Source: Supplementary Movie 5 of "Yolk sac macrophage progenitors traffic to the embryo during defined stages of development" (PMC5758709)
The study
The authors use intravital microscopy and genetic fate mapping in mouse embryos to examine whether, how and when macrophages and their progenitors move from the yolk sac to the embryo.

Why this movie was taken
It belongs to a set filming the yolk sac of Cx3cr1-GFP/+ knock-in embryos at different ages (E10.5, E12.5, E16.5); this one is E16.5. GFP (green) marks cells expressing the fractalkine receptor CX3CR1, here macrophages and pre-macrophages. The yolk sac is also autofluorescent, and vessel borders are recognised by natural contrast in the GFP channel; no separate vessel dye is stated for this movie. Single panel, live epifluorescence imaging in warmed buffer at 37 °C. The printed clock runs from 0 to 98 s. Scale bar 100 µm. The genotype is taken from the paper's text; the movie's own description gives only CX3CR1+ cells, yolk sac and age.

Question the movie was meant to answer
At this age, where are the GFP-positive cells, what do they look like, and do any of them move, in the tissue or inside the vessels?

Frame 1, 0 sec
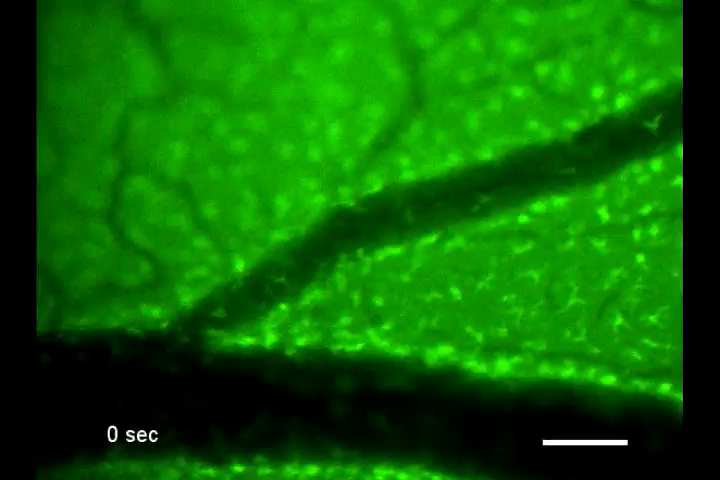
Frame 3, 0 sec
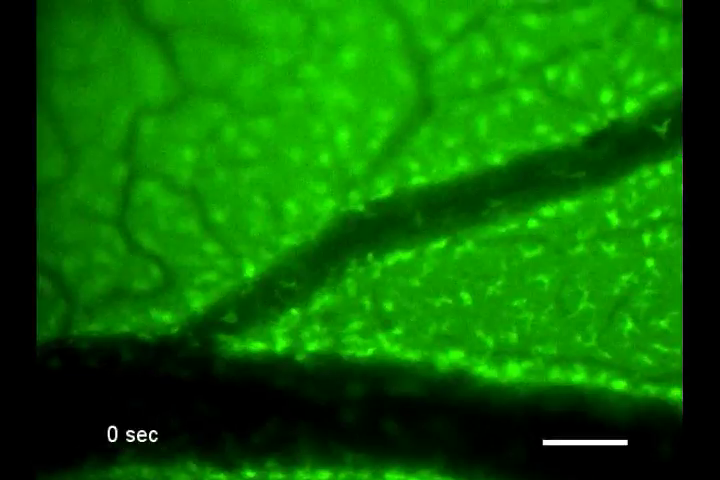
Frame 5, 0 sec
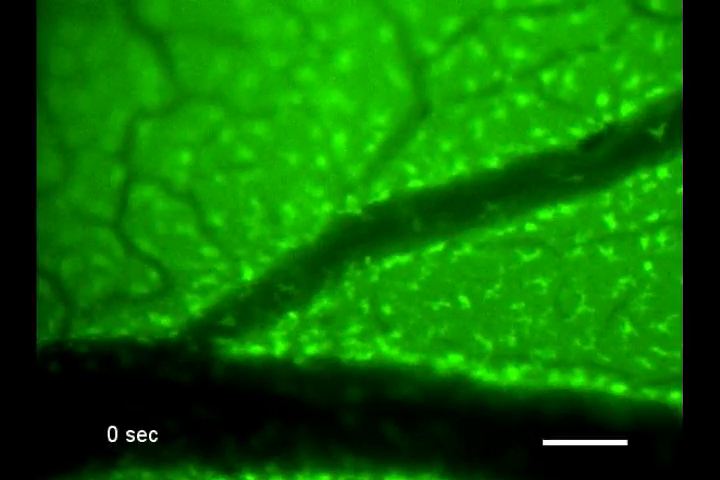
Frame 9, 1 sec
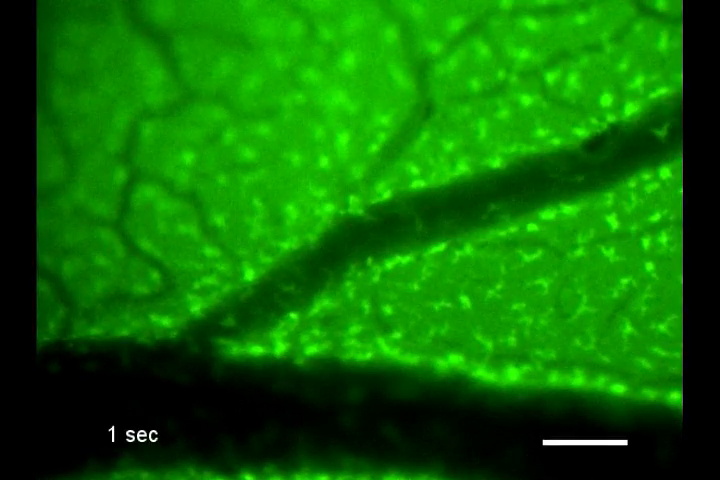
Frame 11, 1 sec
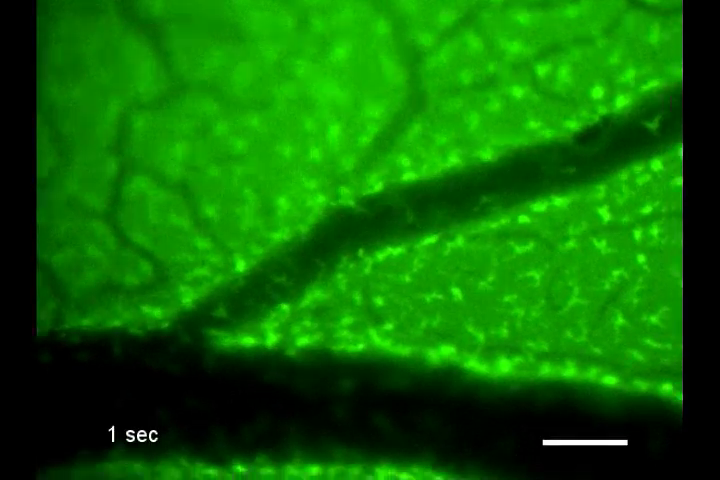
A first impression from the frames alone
A sparse set of process-bearing macrophages stays fixed on or in the wall of a large vessel. Seen: the forked cell keeps its shape and its place relative to the vessel borders for 98 s, through rocking and slow strain. Other cells on the branch only fade and sharpen in place. Known: patrolling monocytes crawl along adult endothelium at many micrometres per minute, and the study reports mature yolk sac macrophages reaching into vessels at a younger age. Inference: these may be wall-resident cells, either perivascular or with processes in the blood, that persist after export of pre-macrophages has declined. Which side of the endothelium they occupy is unknown and decides what they can do, such as sampling blood, clearing material or supporting the wall.

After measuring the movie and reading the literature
Macrophage-like cells stay fixed over a yolk-sac vessel
In one day-16.5 mouse yolk sac, six fluorescent macrophage-like cells seen across a large blood vessel, one of them clearly forked, moved only as the surrounding tissue moved for 98 seconds, but the movie cannot show whether they touch the vessel wall or merely lie over it.

The decisive test for a wall-resident cell, an endothelial label with optical sections, cannot be made from this film. What can be tested is whether the cells move.

By E16.5 the paper plots no GFP-positive cells travelling in yolk-sac blood, yet GFP-positive cells are seen across a large branch vessel. I tracked six. After removing the slow strain and rocking measured from 11 surrounding tissue cells, 6 of 6 shifted by at most 0.91 um over the film; tissue cells treated the same way shifted by up to 0.90 um. A drift of 2 um/min added to tissue tracks was recovered in 11 of 11. Flow, rolling and the many-micrometre-per-minute crawling of patrolling monocytes are therefore excluded for these six. The elongated cell has the largest residual slope, about 0.9 um/min, so very slow movement remains possible. A clear fork, stable throughout, is seen in one cell and a spindle in another; the rest are small or irregular.

Where they sit is open. The forked cell is as bright and sharp as tissue macrophages, so I infer it lies on the objective's side of the blood. The other 5 of 6 are dimmer and softer, so that inference does not cover them. As a group the vessel cells sharpen with the lower tissue sheet (r=0.74), but their brightness covaries more with one another than with nearby tissue cells; the two results pull in different directions on depth. Heartbeat-like rocking explains only a small part of their fading. Whether they are sparser than tissue cells depends on the counting threshold. No bright cell passed along the branch, though dim ones would have been missed; a similar detector shows streaming cells at E10.5.

A fixed cell over a vessel was also tracked at E12.5, 1 of 2 attempted. The E10.5 confocal movie shows a fixed dendritic macrophage crossing the endothelial outline.

The paper already says that dendritic yolk-sac macrophages are often next to vessels, move little, do not travel in blood and can reach into the lumen. The figures I opened do not describe or count the cells over this E16.5 vessel. A later paper finds yolk-sac-derived macrophages in the E16.5 aorta, and in the adult adventitia but not intima or media.

So this is an expected late example of a known, sessile cell type. The fixity is seen; wall residence, persistence beyond 98 s and any function at the blood are untested.

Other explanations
1. Ordinary tissue-sheet macrophages projecting over the vessel, no wall contact (35%, within the 72%). For: same motion as tissue; density not reliably lower. Against: brightness covaries poorly with nearby tissue cells.
2. Outer-wall bodies with processes reaching blood (12%). For: Movie 8 and Fig. 3c-f at E10.5. Against: not resolvable here; no evidence in this film.
3. Luminal cells, adherent or crawling (6%). For: adhesion and rolling occur at E10.5. Against: 2 um/min would have been recovered, and none of 6 showed it. A motionless adherent cell is not excluded.
4. Cells under the vessel (7%). For: 5 of 6 dimmer and softer. Against: the forked cell is not.
5. Debris or autofluorescence (3%). For: several small, compact spots. Against: the clear fork and spindle.
6. Compression freezing dark areas (rejected as the cause of apparent fixity): the spots rock and strain with tissue. It may still affect brightness.

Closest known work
Nearest: PMC5758709 (source, opened): same reporter, organ and sessile dendritic vessel-adjacent macrophages, with lumen protrusions at E10.5. Left as new: only the per-cell measurement that 6 cells seen over one E16.5 vessel do not move relative to tissue. PMC7486394 (passages opened): yolk-sac-derived F4/80-high macrophages in the E16.5 aorta; in adults, in adventitia and not intima or media; embryo vessel, not live. PMC4961461 (passages opened): mostly sessile perivascular macrophages in adult skin reach into blood; these are Cx3cr1-GFP negative. PMC8907187 (abstract only): adult aortic adventitial macrophage progenitors.

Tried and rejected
Pairwise offsets left 2-4 um for the forked cell; the affine test showed this was tissue strain and replaced my earlier caution about 1-2 um/min crawling. Density ratio flips with threshold (0.53 to 1.1): 'sparse' dropped. Brightness argument for a superficial position holds for 1 of 6: narrowed. The heartbeat-like rhythm explains little of the fading: 'largely focus' dropped. Single-cell brightness correlations are noisy because tissue is near saturation. The first moving-cell run returned no counts and no main-movie image; rerun with spike-ins. One Movie 4 object could not be tracked. One intended tissue control in Movie 10 fell on background (peak -4.9) and is ignored. Searches found no direct late yolk-sac match.

